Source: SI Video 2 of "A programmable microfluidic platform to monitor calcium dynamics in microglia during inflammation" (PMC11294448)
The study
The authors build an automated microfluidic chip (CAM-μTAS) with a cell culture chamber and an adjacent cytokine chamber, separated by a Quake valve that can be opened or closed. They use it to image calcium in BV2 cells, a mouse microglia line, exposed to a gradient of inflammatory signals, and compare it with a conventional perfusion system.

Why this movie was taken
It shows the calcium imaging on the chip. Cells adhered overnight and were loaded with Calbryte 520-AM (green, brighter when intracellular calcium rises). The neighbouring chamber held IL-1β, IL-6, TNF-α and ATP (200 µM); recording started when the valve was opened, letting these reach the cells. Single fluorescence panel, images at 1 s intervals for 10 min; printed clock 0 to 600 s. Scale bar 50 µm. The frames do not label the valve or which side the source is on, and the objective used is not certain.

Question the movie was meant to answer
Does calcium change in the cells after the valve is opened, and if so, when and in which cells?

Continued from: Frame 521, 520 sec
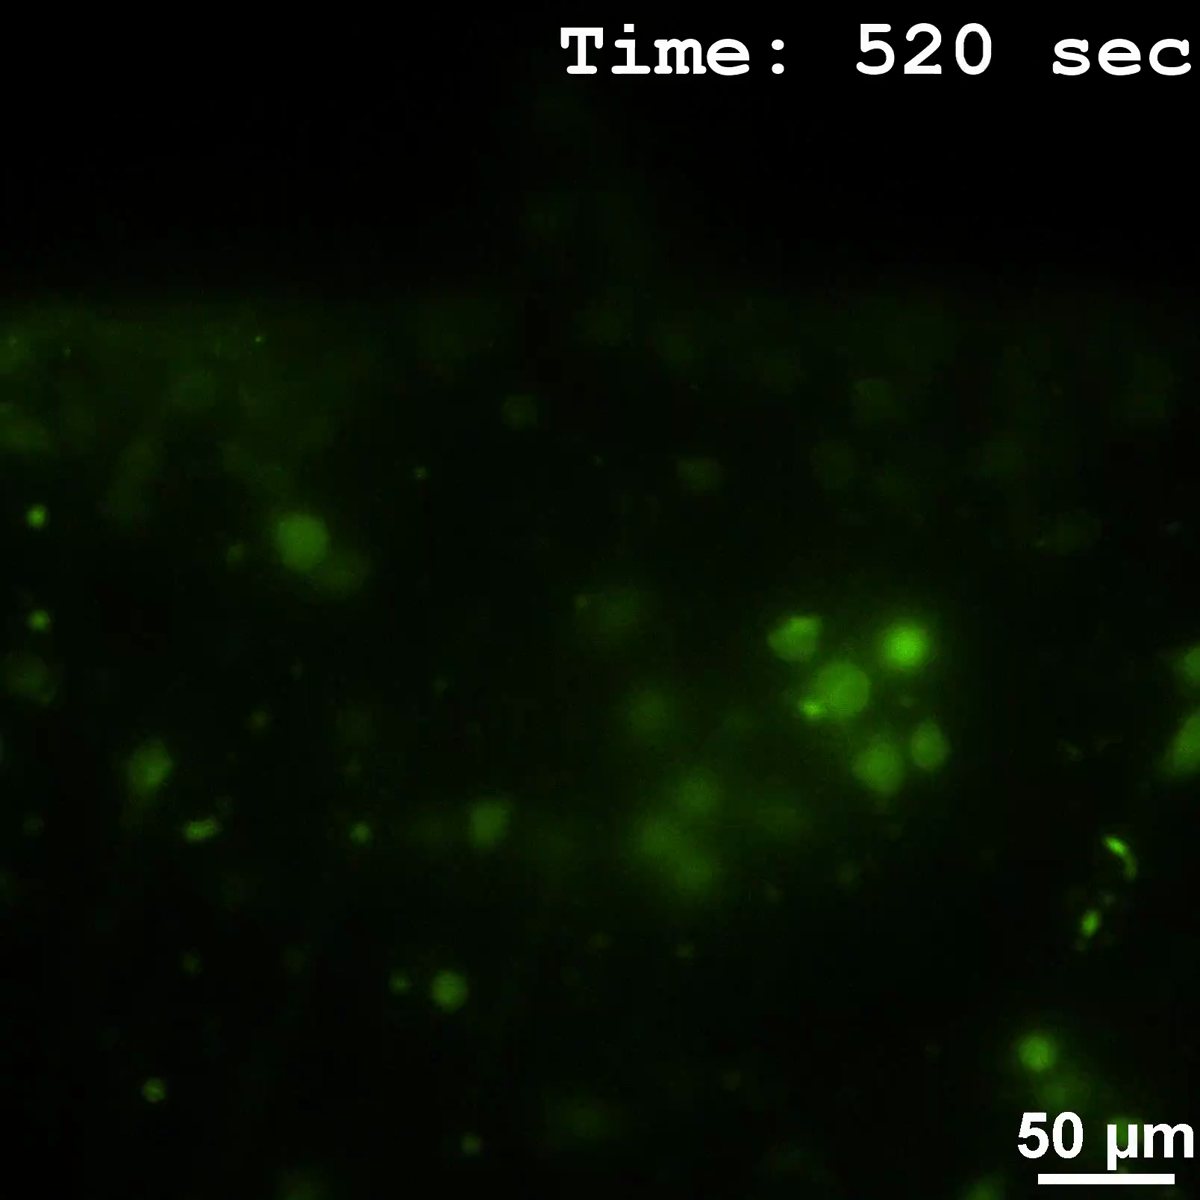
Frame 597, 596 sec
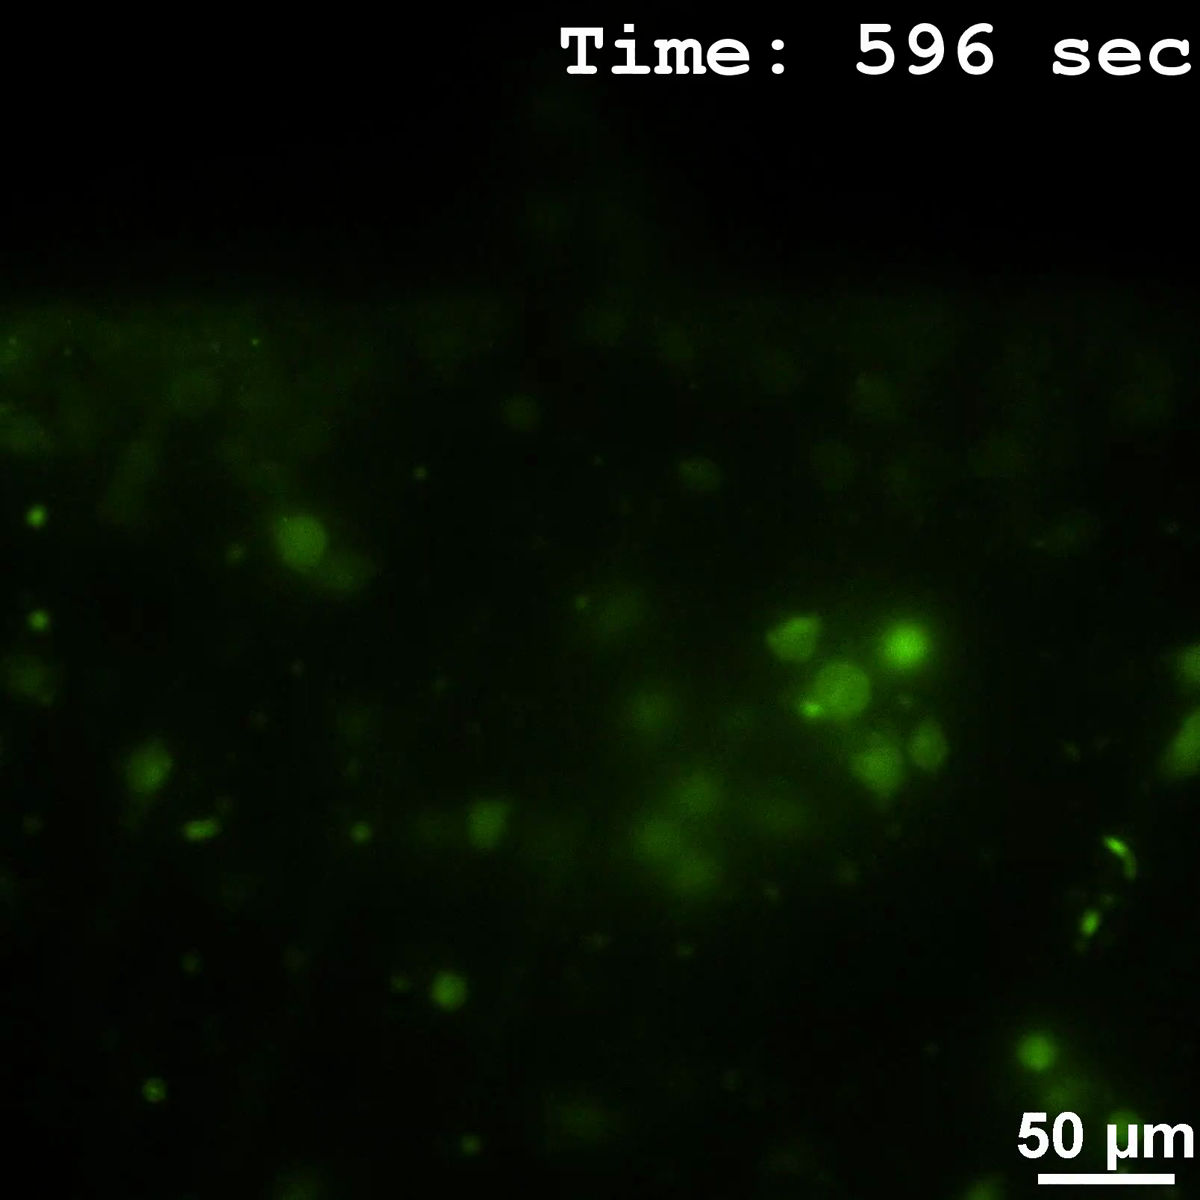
The microglia fire a few last calcium pulses between 520 and 596 s. The cell about 65 µm from the edge spikes once more at 546 s, so its repeated firing persists to almost the end, over roughly nine minutes. The angular left-hand cell, about 170 µm from the edge, rises by nearly a fifth at 534–540 s and recovers. A blurred body more than 300 µm deep brightens briefly in place at about 536 s. They lie far apart and show no shared front, so each cell probably cycles by itself under weak remaining stimulus, or fires spontaneously.

The bright rounded cells keep their positions and fade slightly, consistent with bleaching. The capped cell's cap loses more than its neighbours and ends only a little brighter than its body, favouring a compartment or bleb that empties over one that stably holds dye.

Over ten minutes, an ordered early front crossed the field and was followed by individual pulsing that thinned out. The timing fits arrival of stimulus from the inlet, most likely ATP, but without a closed-valve control ATP cannot be separated from flow, and cytokine signalling remains untested.

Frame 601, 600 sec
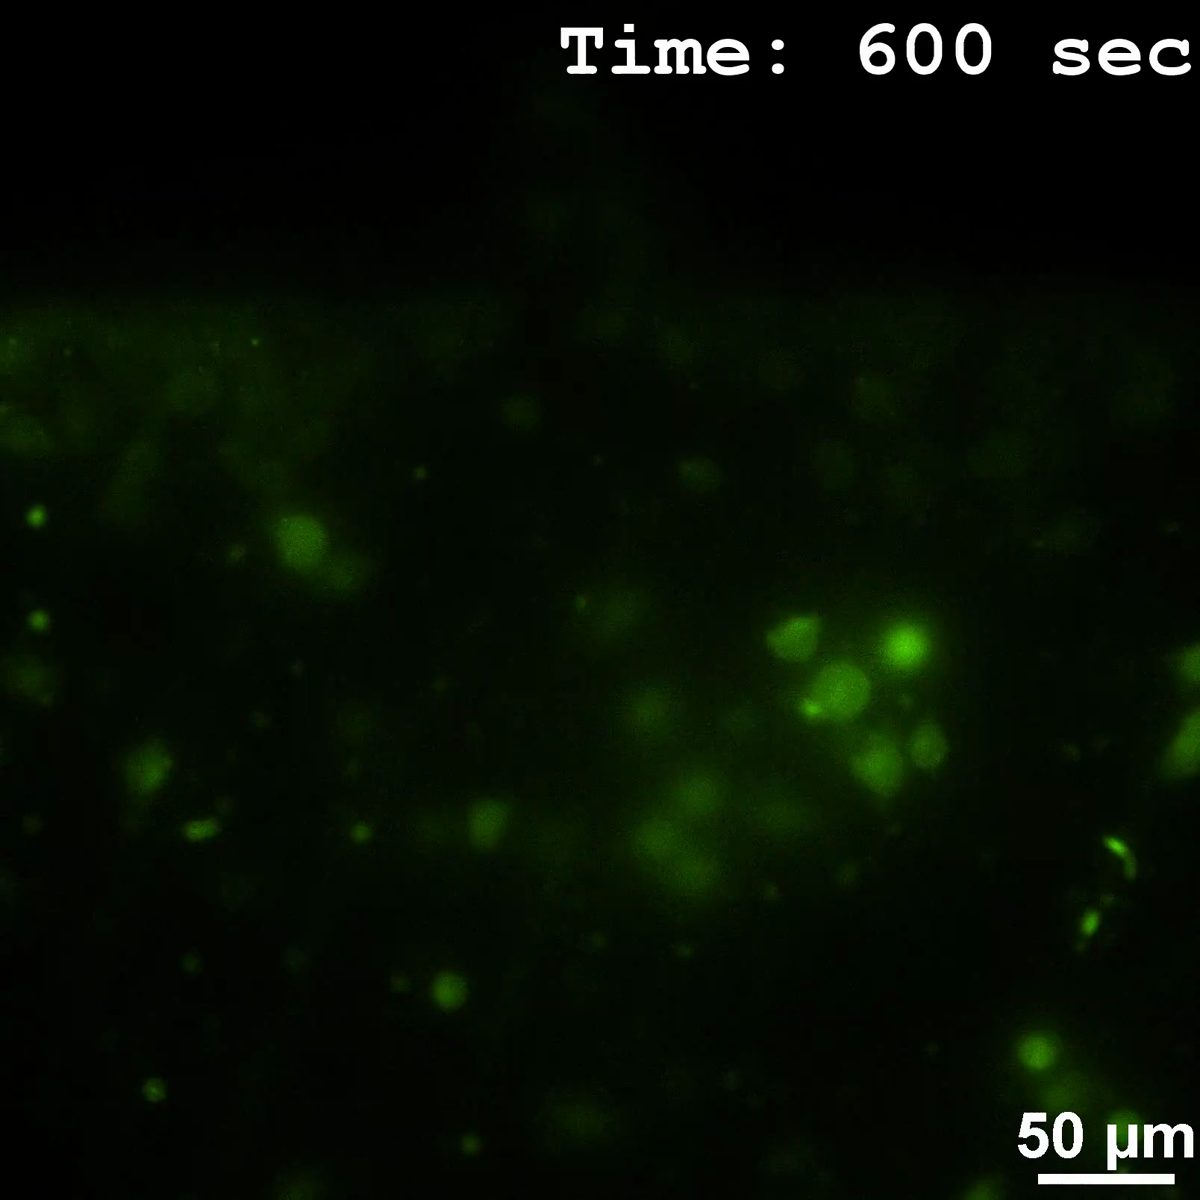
The microglia show no visible calcium change in the last 4 s. Cells in the bright cluster keep their positions and relative signals, and the cell about 65 µm from the chamber edge stays dim, which is no surprise given the gaps of tens of seconds between its recent pulses. The capped cell's cap looks slightly weaker at 600 s, but fine texture shifts in its neighbours too, so these last seconds say little about the slow emptying of the bleb or compartment.

A steady signal means that calcium entry and ER leak are probably matched by PMCA and SERCA, but it does not show that every quiet cell could have responded. Dead or leaky cells, cells with few P2 receptors and dye already near saturation would all look flat. A closing dose of ionomycin, or a fresh, direct ATP pulse, would separate unresponsive cells from those that never received enough ATP.

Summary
BV2 microglia normally keep cytosolic calcium low by pumping it out of the cell or into the ER. ATP can raise it through P2X channels and, in many microglia, P2Y-driven ER release, whereas the cytokines act mainly through slower pathways. Here, Calbryte 520 stayed steady in attached cells for about 20 s after the valve opened. A front then entered from the faint strip beyond the chamber edge: cells in the strip rose at 20–22 s, cells at its mouth by 24 s, and a row about 200 µm away at 38–40 s. About two dozen cells joined by 54 s, some spiking briefly and others decaying over 20–40 s. Two loose cells were carried away at about 2 µm/s, so weak flow accompanied diffusion. Individual cells then pulsed out of step, less and less often, to 546 s. One cell about 65 µm inside the edge fired about 23 times. Slow general fading fits dye bleaching.

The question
Yes: calcium changed after the valve opened, first in cells nearest the strip, which is probably the inlet, and progressively later in deeper cells, at roughly 10 µm/s. A few cells broke the order, including an early one at the far left. Most of the bright rounded cells stayed flat, but one peaked at 44 s and another pulsed at 294 s. Later pulses show no order with distance. The quiet first 20 s serve as a baseline, and the order fits a stimulus delivered from the inlet, most likely ATP. Without a closed-valve or vehicle control, the movie cannot separate ATP from flow or from signals relayed between cells, and it does not test the cytokines. Heavy compression from 380 to 518 s may hide weak pulses.

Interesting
First, the cell about 65 µm from the edge spikes every 6–10 s at first, then mostly 14–50 s apart, to 546 s. I am sure of the repetition, less so of its source. In BV2 cells, oscillations at 100 µM ATP or less were attributed to P2X4, with P2Y responses barely detectable (PMC5083710), yet another study found BV2 waves that need IP3-driven release (PMC5553643). P2X4, P2Y and phospholipase C blockers, with calcium-free medium, would test this.

Second, the front moves at about the speed of calcium waves relayed between BV2 cells, 10.4 µm/s (PMC5553643), so delivered ATP and relayed ATP cannot be told apart here. A fluorescent tracer beside the ATP, vehicle flow alone, and ATP-degrading apyrase in the cell chamber would distinguish them.

Third, one cluster cell pulses at 44, 100 and 120 s, then its body dims while a bright cap persists to about 250 s and steadily fades by 600 s. The sequence is clear; the cause is uncertain. A bleb or compartment could hold dye or calcium and later lose it. A calcium-insensitive dye with membrane and viability stains would separate these.

